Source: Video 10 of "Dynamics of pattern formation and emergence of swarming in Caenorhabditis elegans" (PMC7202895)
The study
The authors place large numbers of worms near bacterial food on agar plates, film them, and ask how oxygen, worm density and the physical properties of the bacterial lawn affect their collective behaviour.

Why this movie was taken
It tests a biofilm-forming lawn in place of the usual E. coli food. The worms are N2, the standard laboratory strain. The lawn is Bacillus subtilis overexpressing the sinI protein to drive biofilm formation on a regular NGM plate; its cells grow in long chains, so the authors thought the bacteria might spread less easily. The bacteria carry GFP, so brighter grey means more bacteria; worms are unlabelled and appear dark. It is a single greyscale time-lapse view. The clock at top left runs from 00:00:00 to 03:40:28, most likely h:min:s (the format used in the paper's similar movies). No scale bar is visible. The dark mass at the top of the first frame is not labelled.

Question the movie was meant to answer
How do the distributions of worms and bacteria change over time on a biofilm-forming lawn?

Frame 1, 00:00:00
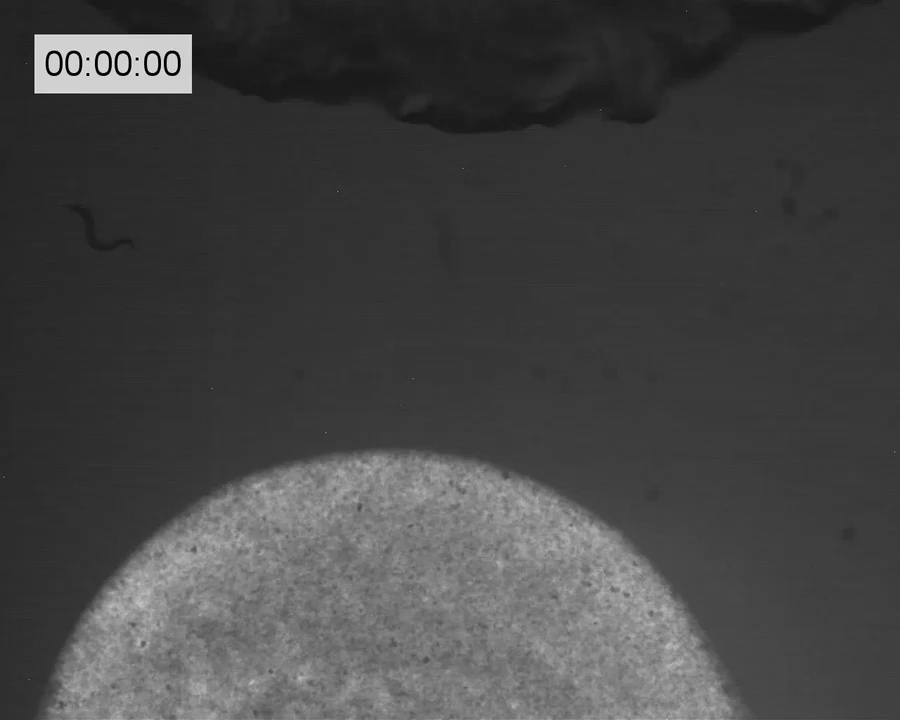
This assay pairs a grazer with a living, oxygen-consuming food source. N2 worms crawl by undulation, find bacteria by chemosensation and swallow them with the pharynx, and they typically slow on food. In other work, worms sense oxygen through neurons such as URX and BAG and often prefer intermediate levels. N2 normally feeds dispersed because its highly active NPR-1 receptor damps this oxygen response, although crowding, where dense bacteria and worms both draw oxygen down, can still favour gathering.

The lawn is *B. subtilis* overexpressing SinI, which is known to antagonise the repressor SinR. This releases matrix genes and promotes unseparated, non-motile chains. The experiment asks whether worms can still collect on, deplete or carry away such bound food.

The lawn is still essentially ungrazed. GFP signal fills a smooth, rounded patch with a sharp border, and its fine mottling probably reflects bundled chains and uneven thickness. The somewhat brighter periphery suggests more bacteria there, as expected from drying or edge growth. No worm is clearly recognisable on the lawn, and one sinuous worm lies on bare agar. The dark, ragged mass facing the lawn is probably the deposited worm population, not yet dispersed, though individual bodies cannot be resolved within it.

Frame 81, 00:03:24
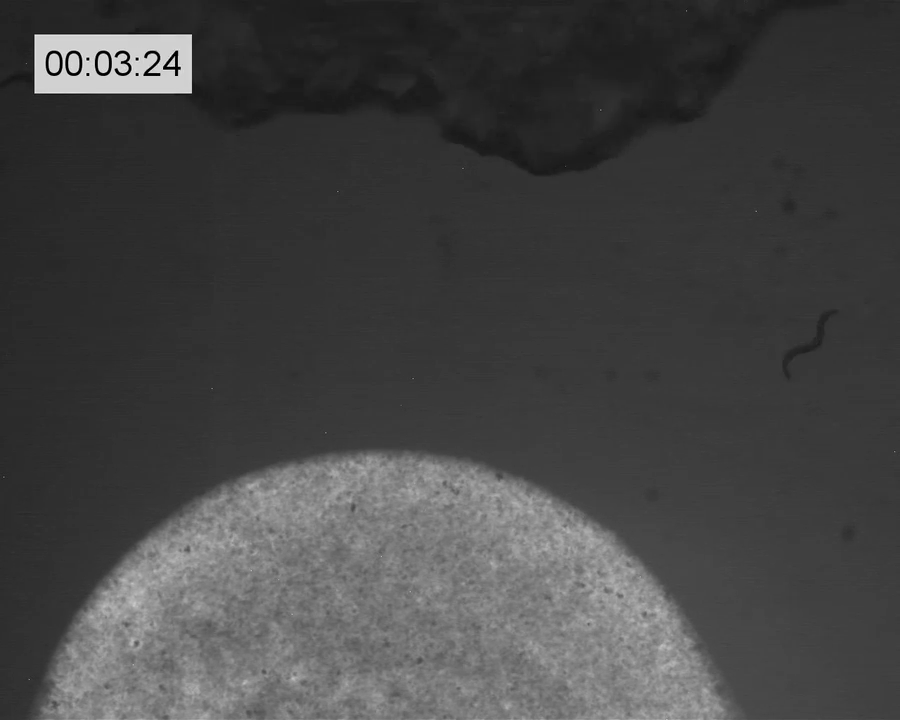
The dark mass is now convincingly a living crowd of worms. Its margin reshapes within tens of seconds: a deep notch opens by about two minutes and is filled again half a minute later, and a broad lobe ends up bulging roughly half a body length closer to the lawn. Passive debris would not do this. Undulating worms probably push the edge outward while water films between their bodies hold them together by capillary attraction. Low oxygen inside the pile may also influence movement, but the frames cannot show that.

A few worms crawl freely across the bare agar. Two appear on one side and then, if they are the same animals, cover about three body lengths in 36 seconds. They travel past the lawn rather than straight to it, which fits active off-food search but gives no clear sign of chemotaxis.

The GFP lawn keeps its border and brightness, so no feeding or bacterial spreading is detectable yet.

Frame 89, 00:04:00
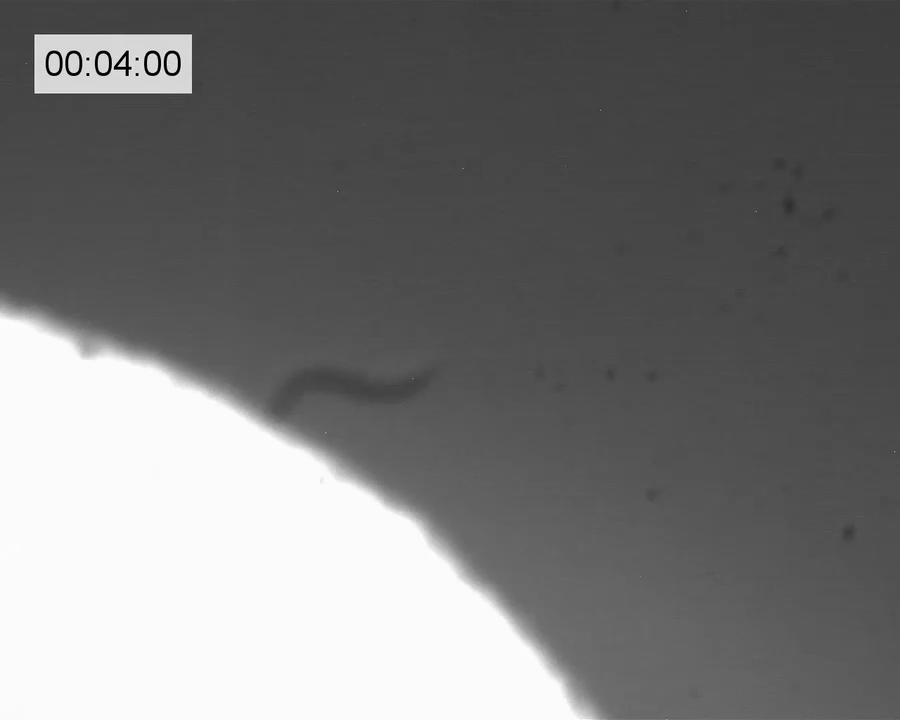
At least one searching worm has turned toward the food. In the 16 seconds before the view changed, the worm on the open agar undulated about 1.3 body lengths obliquely toward the lawn, which revises my earlier reading that the free worms were only passing by. It may have followed bacterial odours or a soluble attractant, but a single track could also be a chance encounter. Over the same seconds, the crowd's main lobe pushed slightly closer to the lawn as gaps opened beside it, and another worm appeared alone near its margin.

At four minutes, a worm meets the lawn's edge with one end, possibly the same animal. Which end is the head is unclear, so contact cannot be called feeding. The field and magnification have changed and the GFP is saturated, so the brighter, apparently larger lawn does not show bacterial growth, and worms or grazing inside it would be hidden. The crowd's absence from this view likewise does not mean it dispersed.

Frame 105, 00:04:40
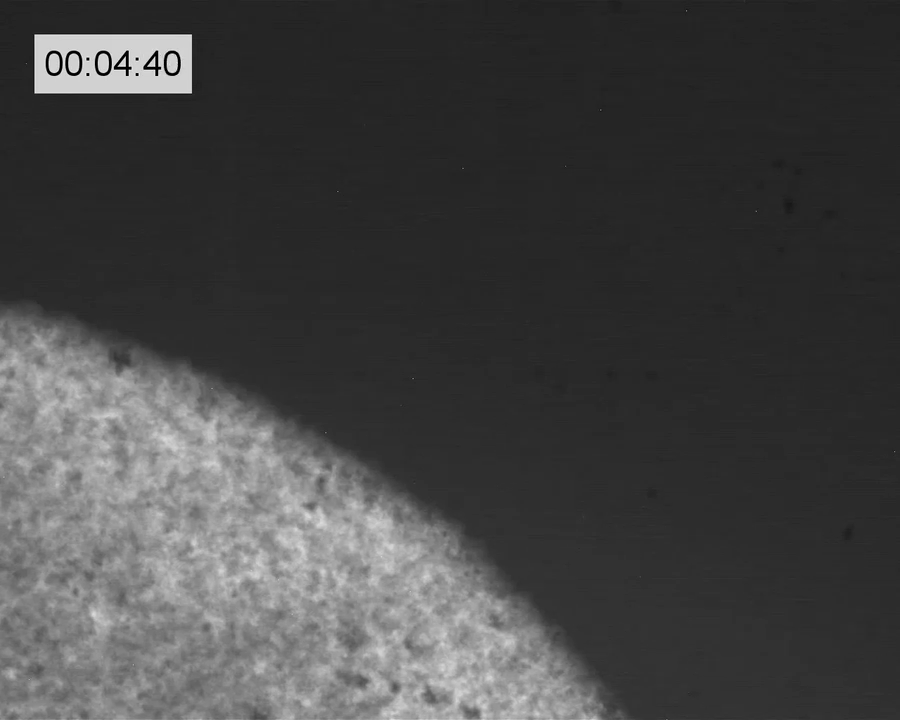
The worm that met the lawn did not visibly settle there to feed. It has left the exposed agar within 20 seconds, and at 00:04:40, with the GFP no longer saturated, no worm-sized silhouette is recognisable in this part of the lawn. It may have crawled through and out of view, or backed off after touching the bacteria; a worm hidden under thick biofilm is less likely but possible. Its departure during the unseen gap cannot be read as avoidance.

The bacteria show no grazed track or dragged fringe near the contact point. Their GFP signal forms a fleecy, woven texture with small dark gaps, which supports the earlier reading of bundled *B. subtilis* chains, probably held by matrix, although single chains are not resolved. The border is slightly displaced, but a dark gap near it moved along with it, so this is a shift in the view, not bacterial spreading.

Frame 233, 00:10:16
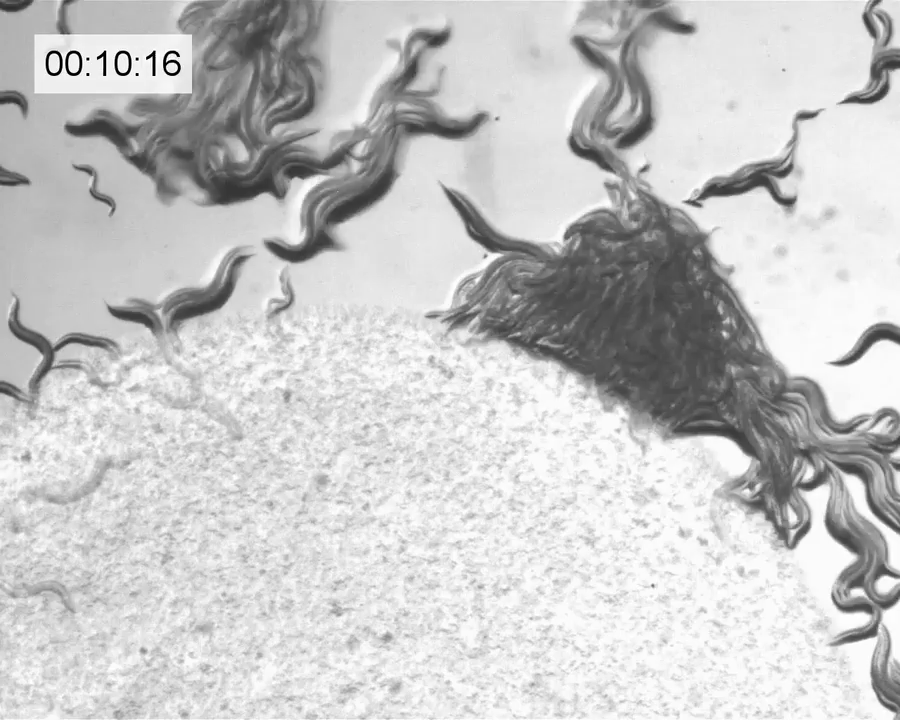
The worms have reached their food, single animals first and then the crowd. From about 00:05:16 one worm lies half inside the lawn's edge, holds still for over half a minute and then slides in, gone from the agar by about 00:07:08. That last body length takes over a minute, several times slower than free crawling, so the biofilm probably resists it or food slows it. A small slit with GFP-bright flanks stays where it entered, so bound bacteria can be indented. A second worm is half in at 00:05:52 and gone from the agar 20 seconds later. Worms can therefore be nearly concealed by this biofilm, so I earlier underrated that possibility.

A tongue of crowded worms follows at about one and a half body lengths per minute, touches the lawn by about 00:07:24 and spreads along its border within a minute. Arrivals probably slow on bacteria while followers press in behind. Side-by-side worms in branching bundles support capillary cohesion, and the crowd is splitting into clusters. Several pale bodies lie inside the lawn at 00:10:16.

The exposed border keeps its shape. Changed illumination makes the final brightness jump uninformative about bacterial density.

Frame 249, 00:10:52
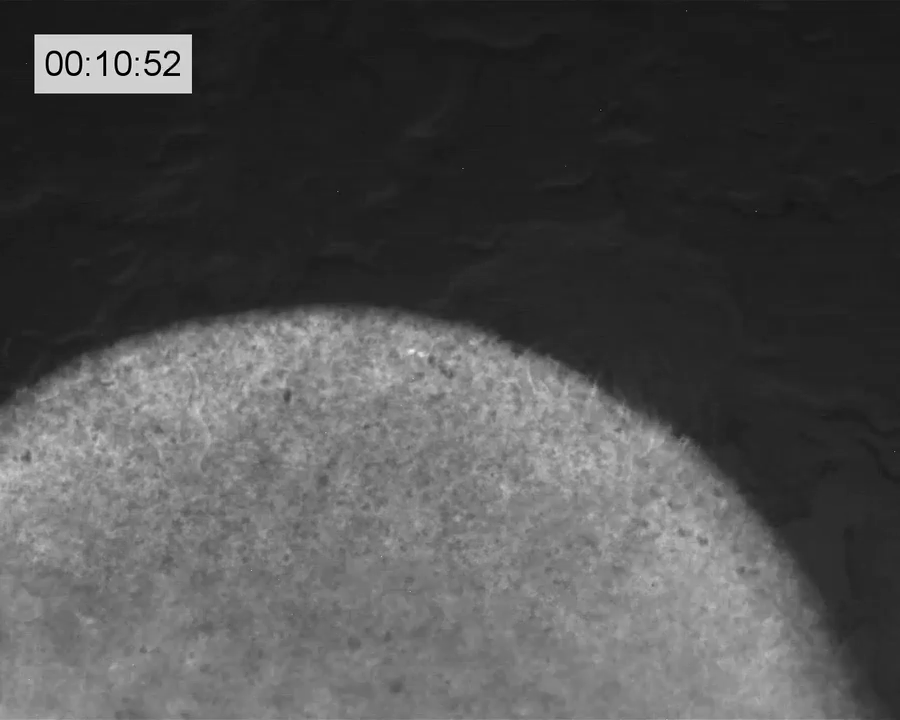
A second stream of worms has joined the first at the food: within 16 seconds its branching tip closed the last stretch of bare agar and touched the lawn border, while the first pile stayed against the edge and its pale internal gaps filled in. The two groups remain separate, so local jamming and water-film cohesion still explain the pattern better than a general attraction between worms. One more pale worm appears inside the lawn, beyond the pile, so some animals do penetrate the matrix.

By 00:10:52 the view shows mainly GFP and hides the worms, but it exposes the border the pile was covering. The bacteria there still form a continuous arc, with no bite-like gap and no clear GFP carried into the crowd. Fine spikes do fringe the border where the pile was pressing, whereas the uncovered part is smoother. Worms probing or tugging chain bundles probably cause this, although native biofilm texture could look similar.

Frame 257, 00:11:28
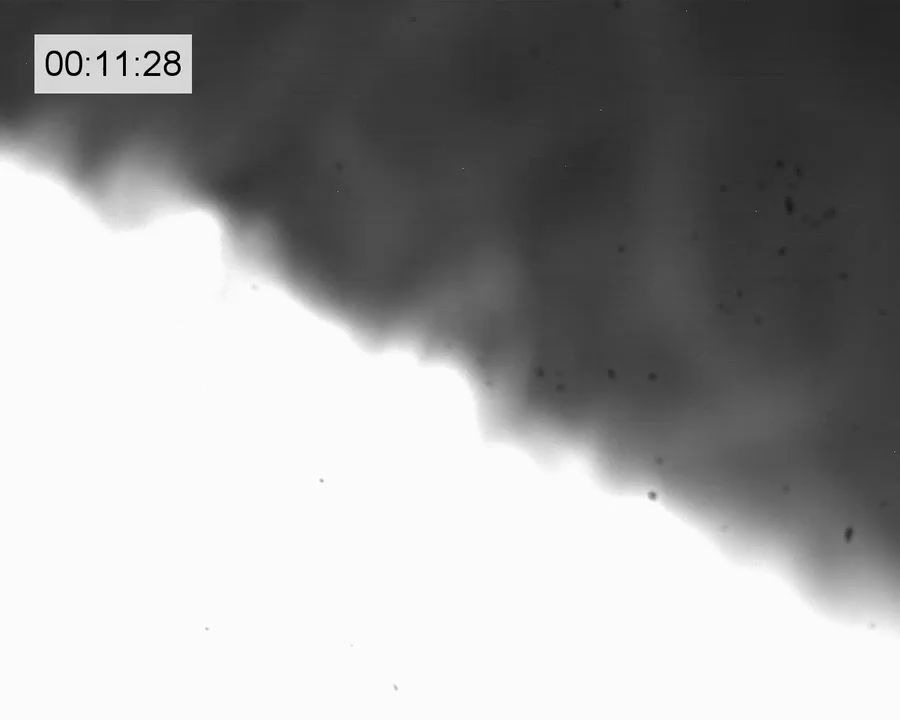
The worms are probably pressing against and over the biofilm's edge, though no single body is resolved. The border, a smooth arc at 00:10:52, is now lobed and notched, and blurred pale bands lie outside it, some running up to the edge. These bands change arrangement between 00:11:12 and 00:11:28, faster than bacterial growth could explain. They are most likely out-of-focus worms and the water films around them scattering GFP light; loosened chain bundles pulled outward are a second possibility.

The notches could be bodies covering the bacteria or real dents made by pushing and feeding. The view has moved and probably magnified between these moments, so one notch cannot be followed to decide. The GFP is saturated, which hides any thinning or worms inside the lawn, and the apparent advance of its border is not spreading. The dark specks stay fixed while the lawn shifts, so they are neither worms nor bacterial fragments. Grazing therefore remains unproven.

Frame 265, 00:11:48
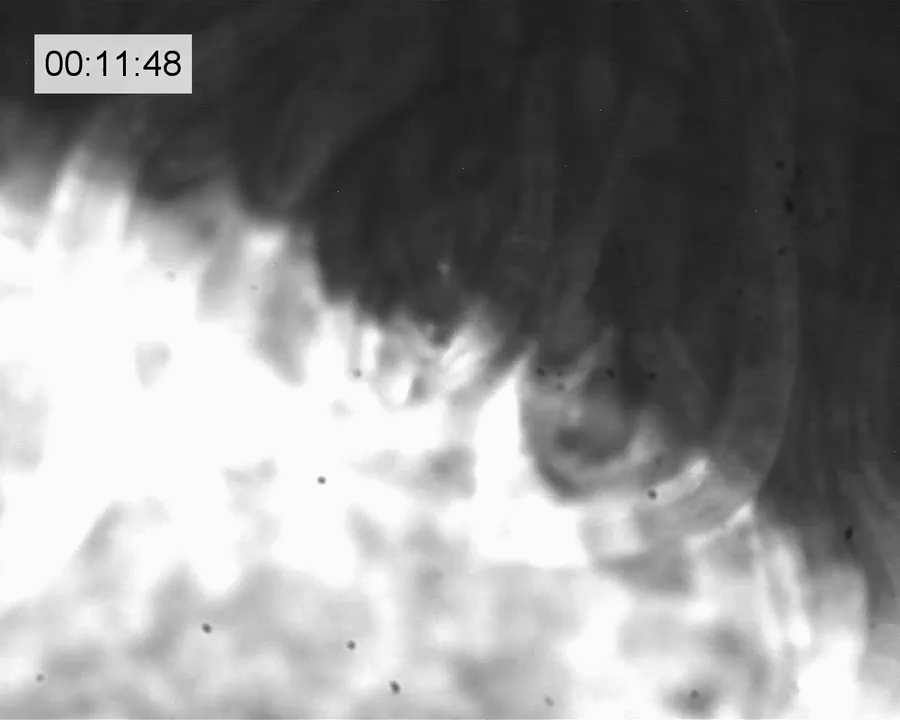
The crowd is now working into the biofilm edge as individual bodies. Long, faintly pale worms lie side by side, pointing roughly into the lawn, and the border between them is drawn into GFP-bright peaks and wedges. This supports worms as the source of the earlier blurred bands and weakens the loosened-chain alternative. One body bends sharply at the border, and beside it a rounded, coiled outline indents the bacteria. These animals are probably turning or slowing on contact with food while neighbours hold them in place, although pharyngeal pumping cannot be seen.

Bacteria standing as sharp walls between bodies suggest a cohesive, matrix-bound lawn that is pushed aside rather than dispersed, but worms simply covering intact lawn could look similar. Dim patches now lie well inside the lawn and could be submerged worms, thinner biofilm or disturbed bacteria. Focus and exposure also changed, so these features may have existed 20 seconds ago, and actual consumption remains unproven.

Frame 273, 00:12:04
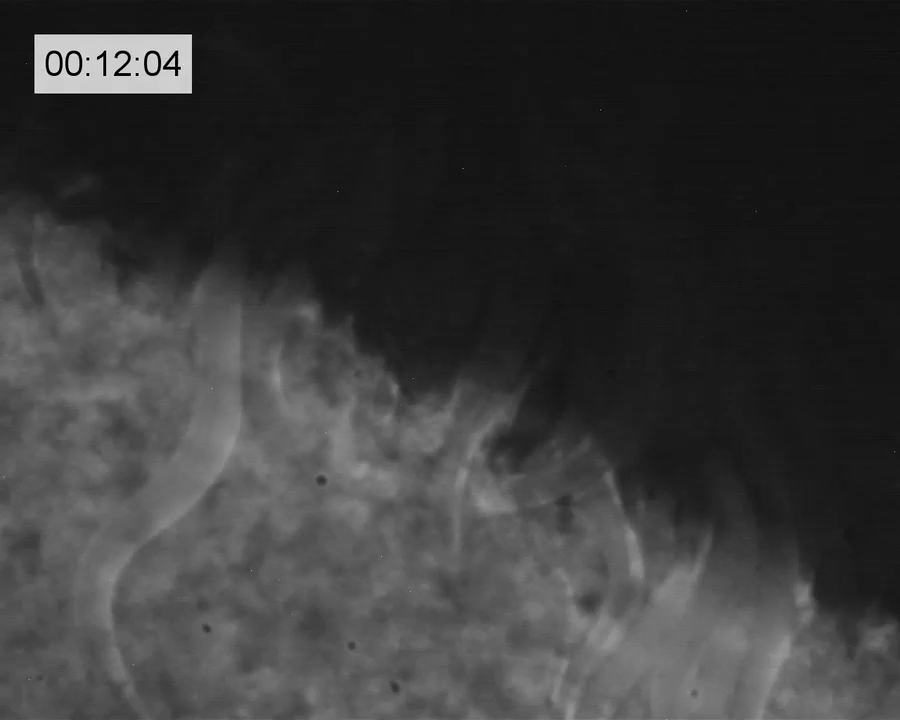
Worms are now clearly extending from the crowd into the biofilm. With the GFP no longer saturated, one sinuous body runs from the border deep into the lawn, and several others enter side by side farther along it. The curved body fits undulatory crawling, but its head is not identifiable, so it could be entering or backing out. Saturation may have hidden it 16 seconds earlier.

The bodies look smooth and pale, and their glow fades where they leave the bacteria. GFP light probably passes through or scatters from these transparent animals, so the glow does not show swallowed bacteria. Bright lines along some flanks could be bacteria pushed into ridges, or light bent by the cuticle and water film.

The mottled chain texture persists right beside the bodies, with no cleared track, supporting local pushing aside over bulk removal. The border is frayed and less steeply peaked, so saturation probably exaggerated the "sharp walls" I described at 00:11:48.

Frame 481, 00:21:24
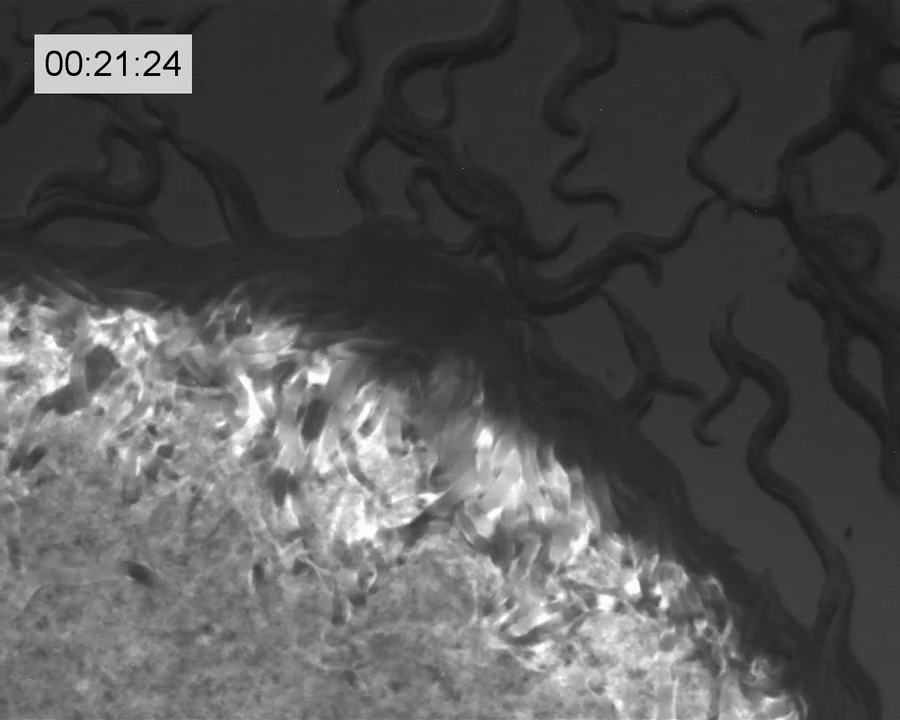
The worms have turned the lawn's rim into a broad invasion zone. By about 00:15 a dense dark band of bodies lines the border, with only a few patches of bacteria disturbed. Over the next six minutes those patches widen and join into a belt nearly a body length deep. Most animals stop there, probably slowing on food and held by resistive matrix and packed neighbours; oxygen drawn down by worms and bacteria may also slow them. A few go farther, leaving the interior's mottled texture largely intact.

Bright GFP ridges now stand between bodies, and at least one keeps its place for about five minutes. This suggests matrix-bound chains pushed aside and held there, supporting displacement over dispersal. Dark gaps could be worms excluding bacteria or truly thinned lawn, so consumption is still unproven.

On the agar outside, branching strings of worms keep touching the band, yet the band thins by about a third: its outer edge draws in by a quarter to nearly half a body length while the bacterial border hardly moves. More worms therefore leave the band, probably into the lawn, than join it.

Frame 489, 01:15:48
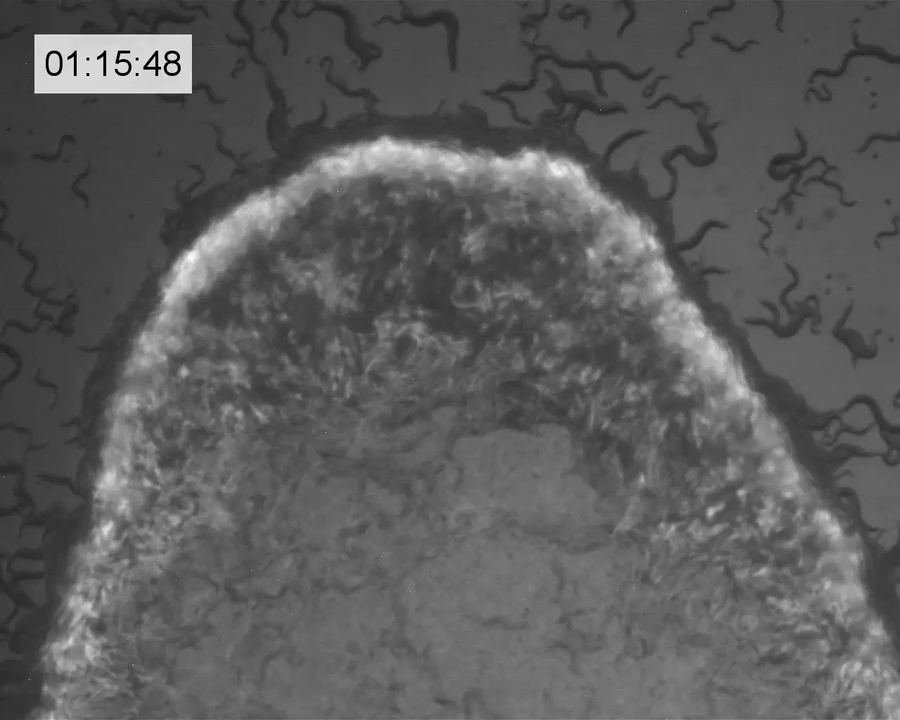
The worms and bacteria have reorganised the lawn into zones. Allowing for the lower magnification, the patchy invasion belt has deepened from nearly one body length to roughly three at the lawn's tip, so the stop I described at 00:21:24 was only temporary. Much of the belt is now dimmer than the smooth interior, with bright strands between dark patches. This strengthens the case for local bacterial loss by feeding and displacement, though packed worms could also mask GFP.

The rim has become a nearly continuous, GFP-rich band. Worms probably push or carry bacteria there and hold them in their shared water film; faster growth in better-oxygenated edge bacteria, or residual original rim, could contribute. The belt's scalloped inner front suggests a cohesive biofilm giving way in pieces. Dark, winding lines beyond it are probably worms or their tracks.

Many worms remain dispersed on the agar, and only a thin dark fringe lines the rim. The 54-minute gap hides whether the change was gradual.

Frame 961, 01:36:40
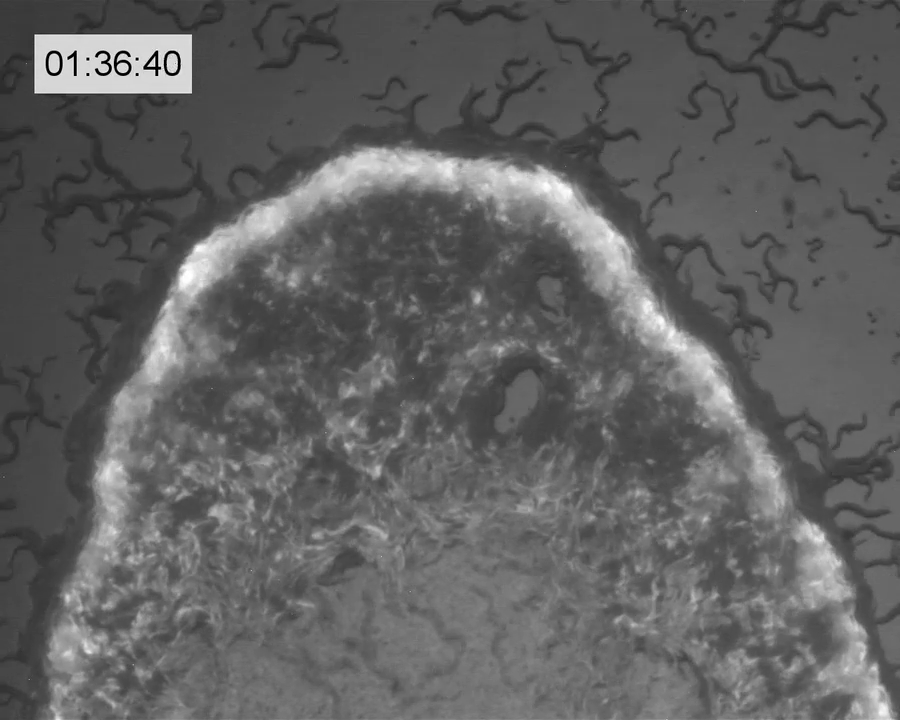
The worms are progressively hollowing out the lawn. Their disturbance front advanced steadily, moving roughly one more body length into the smooth bacteria in 21 minutes, while the belt behind it kept losing GFP.

A notch at that front deepened into a pocket and by 01:36:40 was an enclosed oval. Its smooth, agar-like floor and dark border, resembling the packed worms outside the rim, suggest a hole opening onto bare agar. It could instead be a cut-off remnant of smooth lawn, but a smaller opening appeared by about 01:33 where no smooth lawn remained, favouring the hole. Feeding, together with worms pulling cohesive matrix aside, probably explains both, though ingestion is not visible.

The GFP-rich rim evened out to about a third to two fifths of a body length wide, thinning on the flanks where it had been broad and thickening slightly near the tip, and brightened in most places. It also drew inward on both flanks by up to about a quarter body length. This weakens my suggestion that it is leftover original edge or mainly growth. Worms sharing a contracting water film probably gather and hold bacteria there, while a dark winding network ahead of the front suggests worms or tracks already penetrate the smooth lawn.

